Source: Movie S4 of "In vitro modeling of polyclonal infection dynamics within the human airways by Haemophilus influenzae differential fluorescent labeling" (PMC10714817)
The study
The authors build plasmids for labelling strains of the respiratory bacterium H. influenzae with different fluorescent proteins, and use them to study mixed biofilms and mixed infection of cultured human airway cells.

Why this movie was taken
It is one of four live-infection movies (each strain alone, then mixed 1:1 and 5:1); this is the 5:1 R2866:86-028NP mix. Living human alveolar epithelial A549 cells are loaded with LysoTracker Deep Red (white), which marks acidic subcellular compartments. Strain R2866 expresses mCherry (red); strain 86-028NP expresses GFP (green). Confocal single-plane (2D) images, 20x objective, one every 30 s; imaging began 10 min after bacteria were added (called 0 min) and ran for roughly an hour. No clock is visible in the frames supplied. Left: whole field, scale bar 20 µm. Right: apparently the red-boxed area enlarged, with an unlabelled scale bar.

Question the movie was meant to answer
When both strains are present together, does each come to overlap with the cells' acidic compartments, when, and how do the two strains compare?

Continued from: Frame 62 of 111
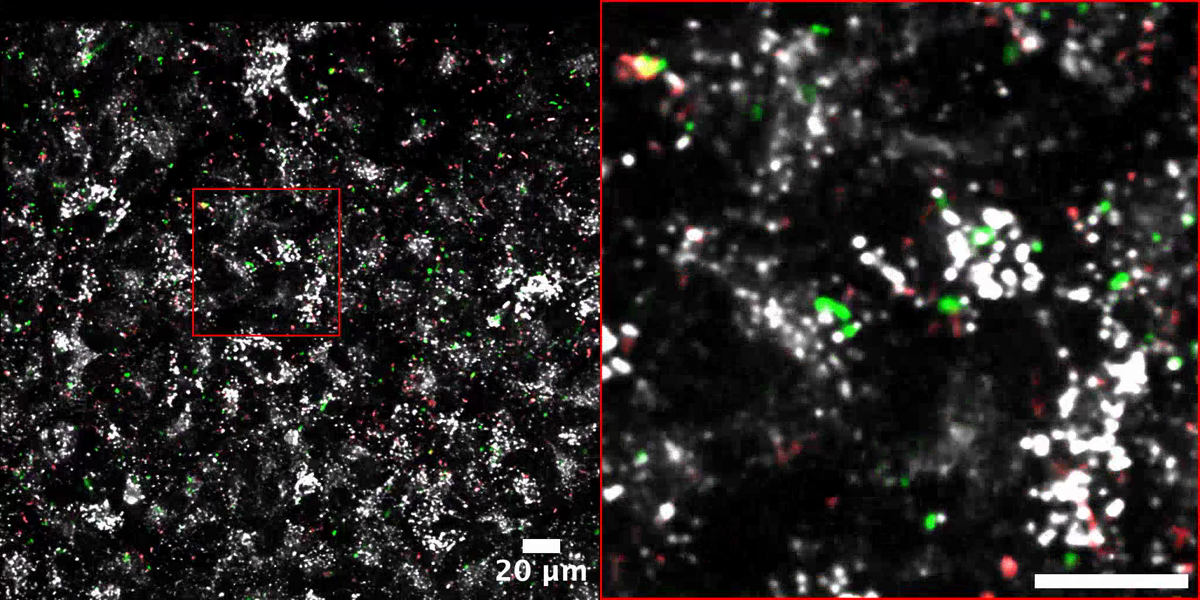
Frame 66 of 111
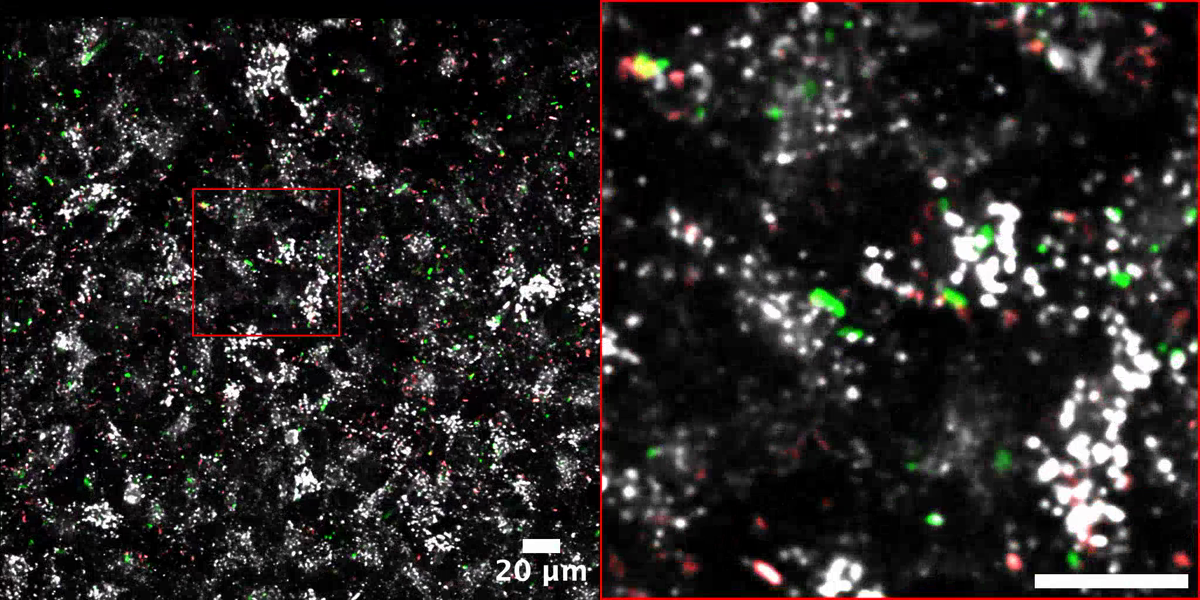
The mobile acidic organelles keep making contacts with 86-028NP that last a minute or so. In the compact cell, the LysoTracker centre noted at frame 62 stays ringed by GFP for about another minute, then shifts toward its edge. That makes it more than a single-frame candidate, but the separation favours an organelle passing above or below over a lumen enclosing the bacterium. In the gap, the tethered punctum moves onto its 86-028NP bacterium only in the last frame.

R2866's elongated signal, now about 27.5 min old, stays visible as a streak while puncta crowd its lower end again, so this partial cover looks like another cycle of organelle movement.

Below the compact cell, R2866 overlaps 86-028NP again for the last three frames. The breakup noted at frame 62 was therefore temporary, or a brief loss from the plane.

Beside a faintly loaded cell, a broad, dim GFP signal brightens over 1.5 min without a LysoTracker punctum, probably 86-028NP settling toward the focal plane rather than being acid-quenched.

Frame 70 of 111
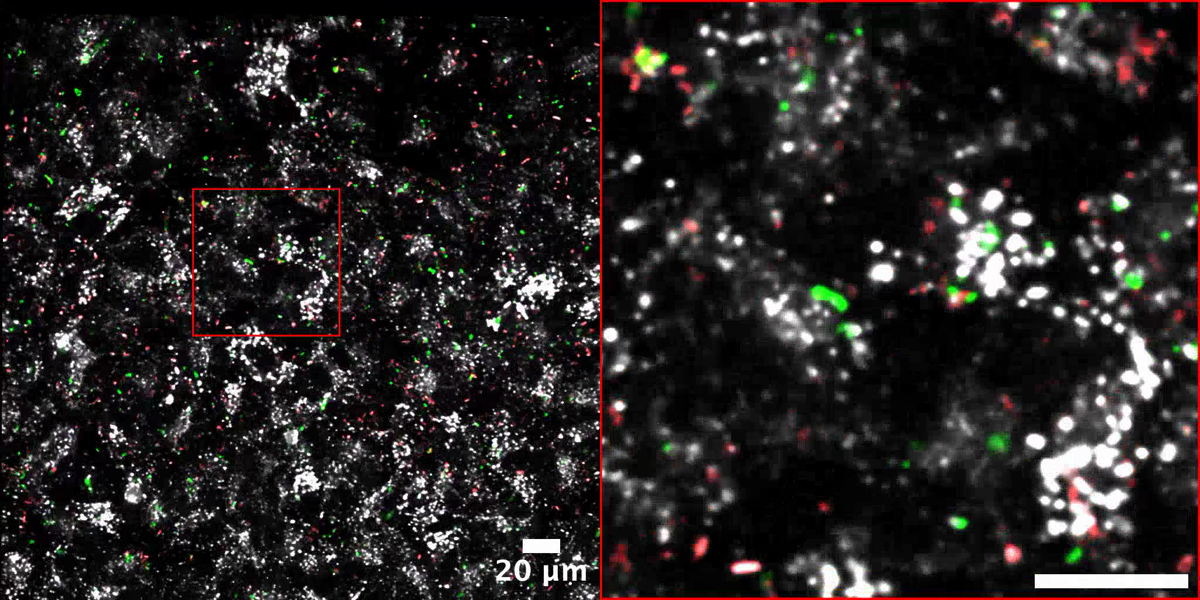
R2866 gathers abruptly on a faintly loaded A549 cell near the upper edge of the layer. The separate mCherry spots lying along this cell are joined by brighter signal, and in about a minute they merge into a branched mass several micrometres across. That is too fast for growth, so bacteria are probably settling among those already attached, or the cell surface is folding them into the plane. Few LysoTracker puncta overlap it.

Acidic organelles stay longest with two 86-028NP bacteria. In the compact cell, the LysoTracker punctum returns to the GFP centre, overlaps it through three more frames, then fades or leaves the plane; this recurrent contact began about 4 min ago. At the heavily loaded cell's upper end, another 86-028NP signal keeps a LysoTracker core while its GFP narrows to an edge. Acid quenching is possible, but so is an organelle sliding across it.

R2866's elongated signal, now about 29.5 min old, becomes more exposed as organelles rearrange into an arc around it, again arguing against progressive enclosure. Below the compact cell, R2866 stays with 86-028NP while the GFP splits into two spots, probably clump rearrangement rather than division. The broad, dim GFP beside the faintly loaded cell under the compact cell stays blurred.

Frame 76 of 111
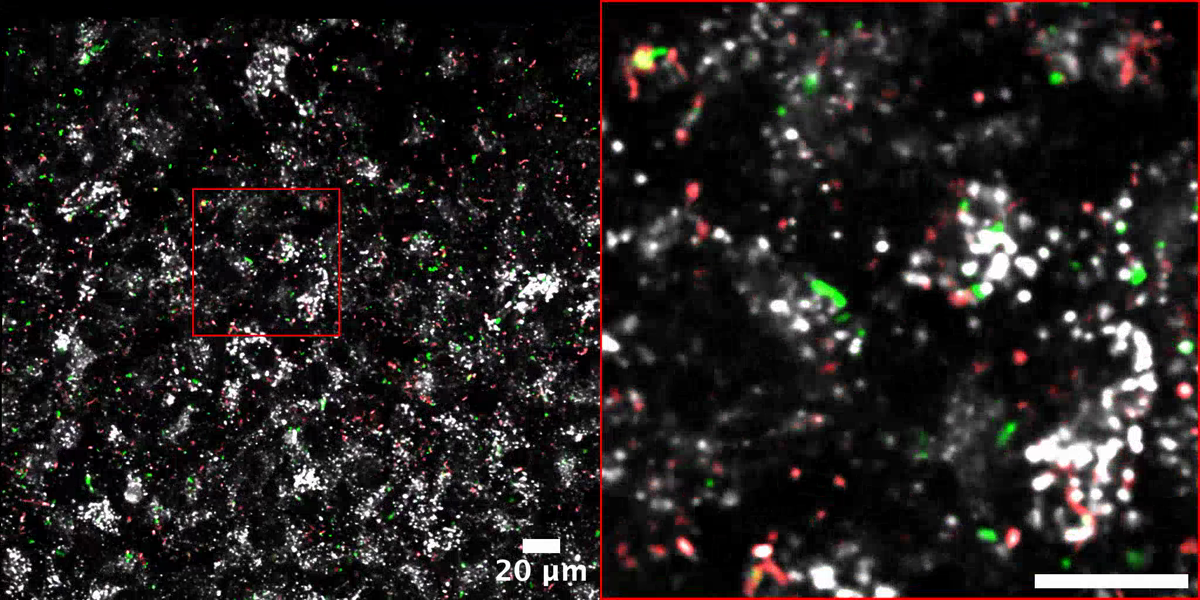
R2866 gathers into larger contacts while acidic organelles keep rearranging around anchored bacteria. Near the lowest loaded cell, a pale-cored R2866 rod is joined by branching R2866 and a little 86-028NP, and the group holds for about two minutes. On the faintly loaded cell near the upper edge of the layer, R2866's branched mass also stays throughout. That fits bacteria sticking together, and shows that not all pale-cored R2866 bodies are passing through.

Beside the faintly loaded cell under the compact cell, the broad, dim GFP signal sharpens into a compact rod and stays, supporting the earlier reading of 86-028NP settling into the plane.

In the compact cell, 86-028NP's GFP shrinks to small patches as LysoTracker puncta pack together; organelles covering it, a depth change or acid quenching could each explain this. At the heavily loaded cell's outer side, another 86-028NP signal rims a LysoTracker core for about two minutes, a candidate for acidic residence.

R2866's elongated signal, now about 32.5 min old, straightens and then bends again with only partial coverage, still without an enclosing compartment.

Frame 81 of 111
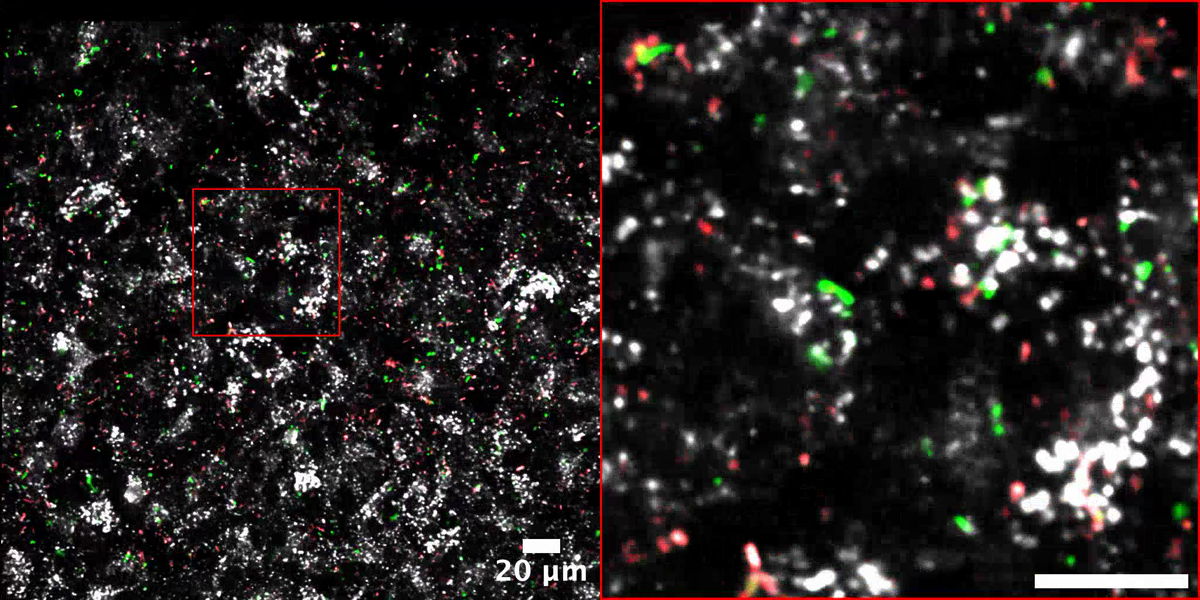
Both strains keep making new contacts beside acidic organelles, and no A549 compartment clearly closes around a bacterium. Near the anchored 86-028NP rod at the left-hand loaded cell, a faint GFP haze appears and brightens over about two minutes, and by the last frame a LysoTracker core lies over part of it. The gradual rise fits another 86-028NP bacterium settling into the focal plane better than uptake followed by acidification; the core makes it a new overlap candidate.

A pale-cored R2866 body leaves an 86-028NP neighbour and creeps roughly 6 µm to the edge of the heavily loaded cell's cluster. Twitching or dragging by the moving cell surface could each explain this; it is much slower than the earlier drifters.

R2866's elongated signal, now about 35 min old, is again largely covered as organelles regroup, repeating the earlier cycle. 86-028NP lies beside its outer end and overlaps it in the last two frames, so the strains now meet inside this cluster. In the compact cell, R2866 stays against 86-028NP, whose other GFP patches reappear among the puncta, making shifting cover or depth likelier than progressive acid quenching. The acidic-residence candidate at the heavily loaded cell's outer side is no longer evident by the end.

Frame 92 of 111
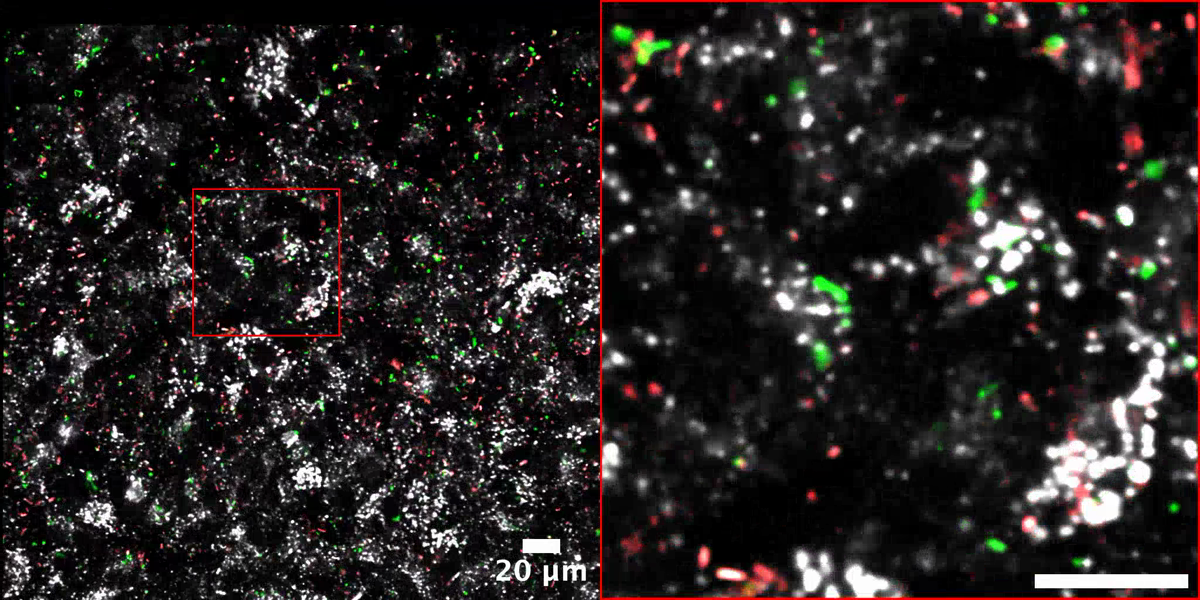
86-028NP now gives its longest overlap with an acidic organelle. Beside the left-hand loaded cell, a LysoTracker core recurs inside the hazy GFP signal throughout these 5.5 min, intense at first, then fainter and shifting within it. GFP persists around the core, so an organelle lying just above or below the bacterium remains as plausible as an acidic lumen. The neighbouring 86-028NP rod lengthens from about 5.5 to 6.3 µm over some two minutes, curving along the puncta, then shortens again beside a row of spots. A change so fast and reversible is not growth; a chain tilting into the plane or another bacterium lying alongside is likelier.

In the compact cell, 86-028NP's GFP persists among crowded puncta, and at the lower edge another stays against one LysoTracker punctum for about 2.5 min, side by side rather than enclosed.

R2866's elongated signal, now about 40.5 min old, reappears only as broken patches as the packed organelles separate, with a little 86-028NP against them. A pale-cored R2866 body at that cluster's edge merges with a LysoTracker mass, then separates and stays pale, so its paleness says little about acidity.

The R2866 group near the lowest cell rearranges into separate rods but holds together, and a distant mixed clump gains 86-028NP.

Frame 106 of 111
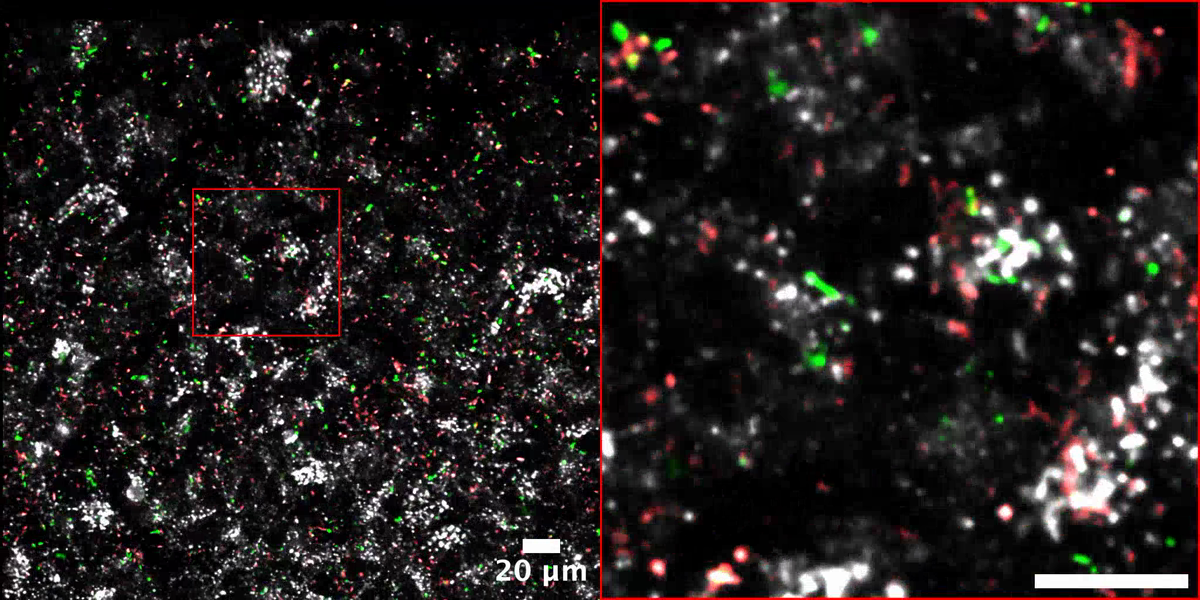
R2866 builds its most extensive association with the heavily loaded A549 cell. Its signal, broken patches seven minutes ago, becomes a branched mCherry network threading between LysoTracker puncta, with arms reaching past the cluster by the last frames. Faint separate patches appear there first and then join, so several bacteria or chains are probably collecting. A branched shape spanning many organelles does not fit one enclosing compartment. On the faintly loaded cell near the upper edge of the layer, R2866's branched mass draws into a straight streak of about 8–9 µm beside few puncta, so gathering does not require a dense acidic cluster.

The long 86-028NP overlap beside the left-hand cell ends. The LysoTracker core moves to the GFP's lower edge and leaves about 10 min after it appeared, while GFP stays bright, which favours an organelle above or below the bacterium over an acidic lumen. R2866 settles beside this bacterium, and the nearby 86-028NP rod loses its row of spots but stays over 5 µm long.

In the compact cell, LysoTracker puncta briefly ring a bright 86-028NP body, then its GFP splits into patches again, so enclosure remains unproven. At the upper edge, mCherry intermittently overlaps 86-028NP as their mixed contact continues. The pale-cored R2866 body ends just outside the heavily loaded cluster, still pale.

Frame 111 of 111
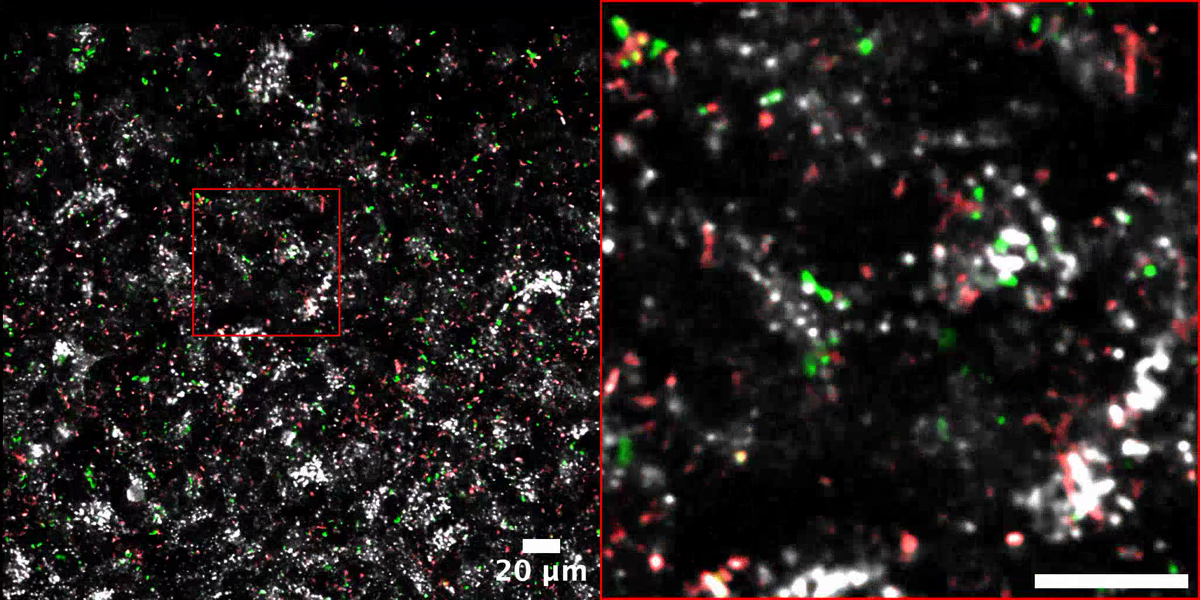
By about 65 min after inoculation, both strains sit intimately among the A549 cells' acidic organelles, but neither is clearly enclosed. In the heavily loaded cell, R2866's branched arms outside the cluster persist throughout, so the network is a stable association. Within the cluster, LysoTracker puncta crowd into larger masses, leaving mCherry mainly along one flank; earlier cycles of cover and exposure argue against calling this capture. R2866's straight streak on the faintly loaded cell also holds, and dim branched mCherry spreads beside the compact cell.

In the compact cell, acidic organelles rearrange into a ring over the last minute, with 86-028NP's GFP patches mostly between and outside its segments, which favours close packing over acidic residence. The mixed contact at its upper edge loosens as mCherry and GFP separate. Near the top, another 86-028NP signal turns pale-centred for several frames, a late overlap candidate.

Both strains thus overlapped acidic compartments repeatedly, but mostly transiently: R2866 as streaks that grew into branched groups, 86-028NP as anchored rods or patches that stayed about as long. Acid-quenched GFP could make 86-028NP's overlap an underestimate, and the intensely labelled organelles could mask either strain.

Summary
A549 cells concentrate LysoTracker in acidic endolysosomes that shuffle constantly but remain clustered within each cell. *H. influenzae* reaches this layer, touches it loosely, and either leaves or holds on. At 0 min (10 min after inoculation) both strains were sparse. Over 55 min, detected signals across the whole field rose from roughly 75 to 590 for R2866 and 60 to 340 for 86-028NP, mainly through continued settling, perhaps with some growth.

86-028NP anchored early as single rods, including one among the compact cell's organelles from about 7.5 min. R2866 first flickered in and out, but from about 5 min an elongated signal held against the heavily loaded cell. Puncta repeatedly covered and exposed both (86-028NP at 14.5–18 min, R2866 at 28–30.5 min), as expected if mobile organelles pass above or below bacteria. Mixed pairs appeared by 7 min and lasting clumps from about 18 min. R2866 formed branched groups on a faintly loaded cell from about 34 min and on the heavily loaded cell by 45–55 min. No compartment clearly closed around either strain.

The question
Partly. Both strains overlapped acidic compartments in projection. 86-028NP did so from about 4 min (frame 9), with longer contacts at 30–34.5 min (frames 62–70) and, longest, about 40–49.5 min beside the left-hand cell (frames 81–100), ending when the organelle moved off while GFP stayed bright. R2866 partly overlapped a punctum by 7 min (frame 15), most extensively around 28 min (frame 57) and 52.5 min (frame 106).

Across the whole field, LysoTracker covered about 11% of the area just around 86-028NP against 9% around nearby shifted positions, and 7.5% against 8% for R2866. Thus 86-028NP had at most a slight preference and R2866 none. Direct R2866 overlap is overestimated, because bright mCherry bacteria look pale even in dark areas and when R2866 infects alone. Conversely, acid-quenched GFP and saturated LysoTracker could hide bacteria inside compartments. R2866 was only 1.2–1.7 times as frequent as 86-028NP in this 5:1 mix, but the 1:1 movie gave 0.3–0.5; unequal detection is therefore likely. Neither strain showed sustained enclosure or clear co-transport, so acidic residence is unproven. An hour may also be early: in other airway cells, 86-028NP trafficking was examined at 4 h for early endosomes and 24 h for LAMP1 (PMC6135960). LysoTracker area fell about 30% here and similarly with R2866 alone, so bleaching, dye loss or focus may lower late overlap.

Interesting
1. The strains share clumps. Late on, about 29% of 86-028NP signals lay within about 2 µm of R2866, against 11% for nearby shifted positions; the 1:1 movie gave 12% against 4%. A few percent could be signal overlap between channels. Confidence is fairly high that association exceeds chance, low for why. The 86-028NP adhesin HMW1 increases self-aggregation and grouped uptake in other strains (PMC4849778), so adhesins are one candidate; preferred sites on the cells are another. Test with adhesin or pilus mutants.

2. R2866 forms long, then branched structures on at least two cells (frames 11–111 and 68–111), one with few acidic organelles. These could be chains, filaments, an early microcolony, or bacteria lined along folds or protrusions of the cell. Confidence is high for persistence, low for mechanism. The displayed R2866-alone frames lacked them but held far fewer bacteria. Test with z-stacks, membrane and septum stains, and R2866 alone at matched density.

3. R2866's pale cores track mCherry brightness (frames 47–57, 76, 92–111). mCherry light reaching the far-red channel, display saturation or dye bound to bacteria could explain this. Confidence is high that pale R2866 alone does not mean a lysosome, moderate about which cause. Test with R2866 on undyed cells, bacteria plus dye without cells, bafilomycin, and LAMP1 with outside-only antibody staining.

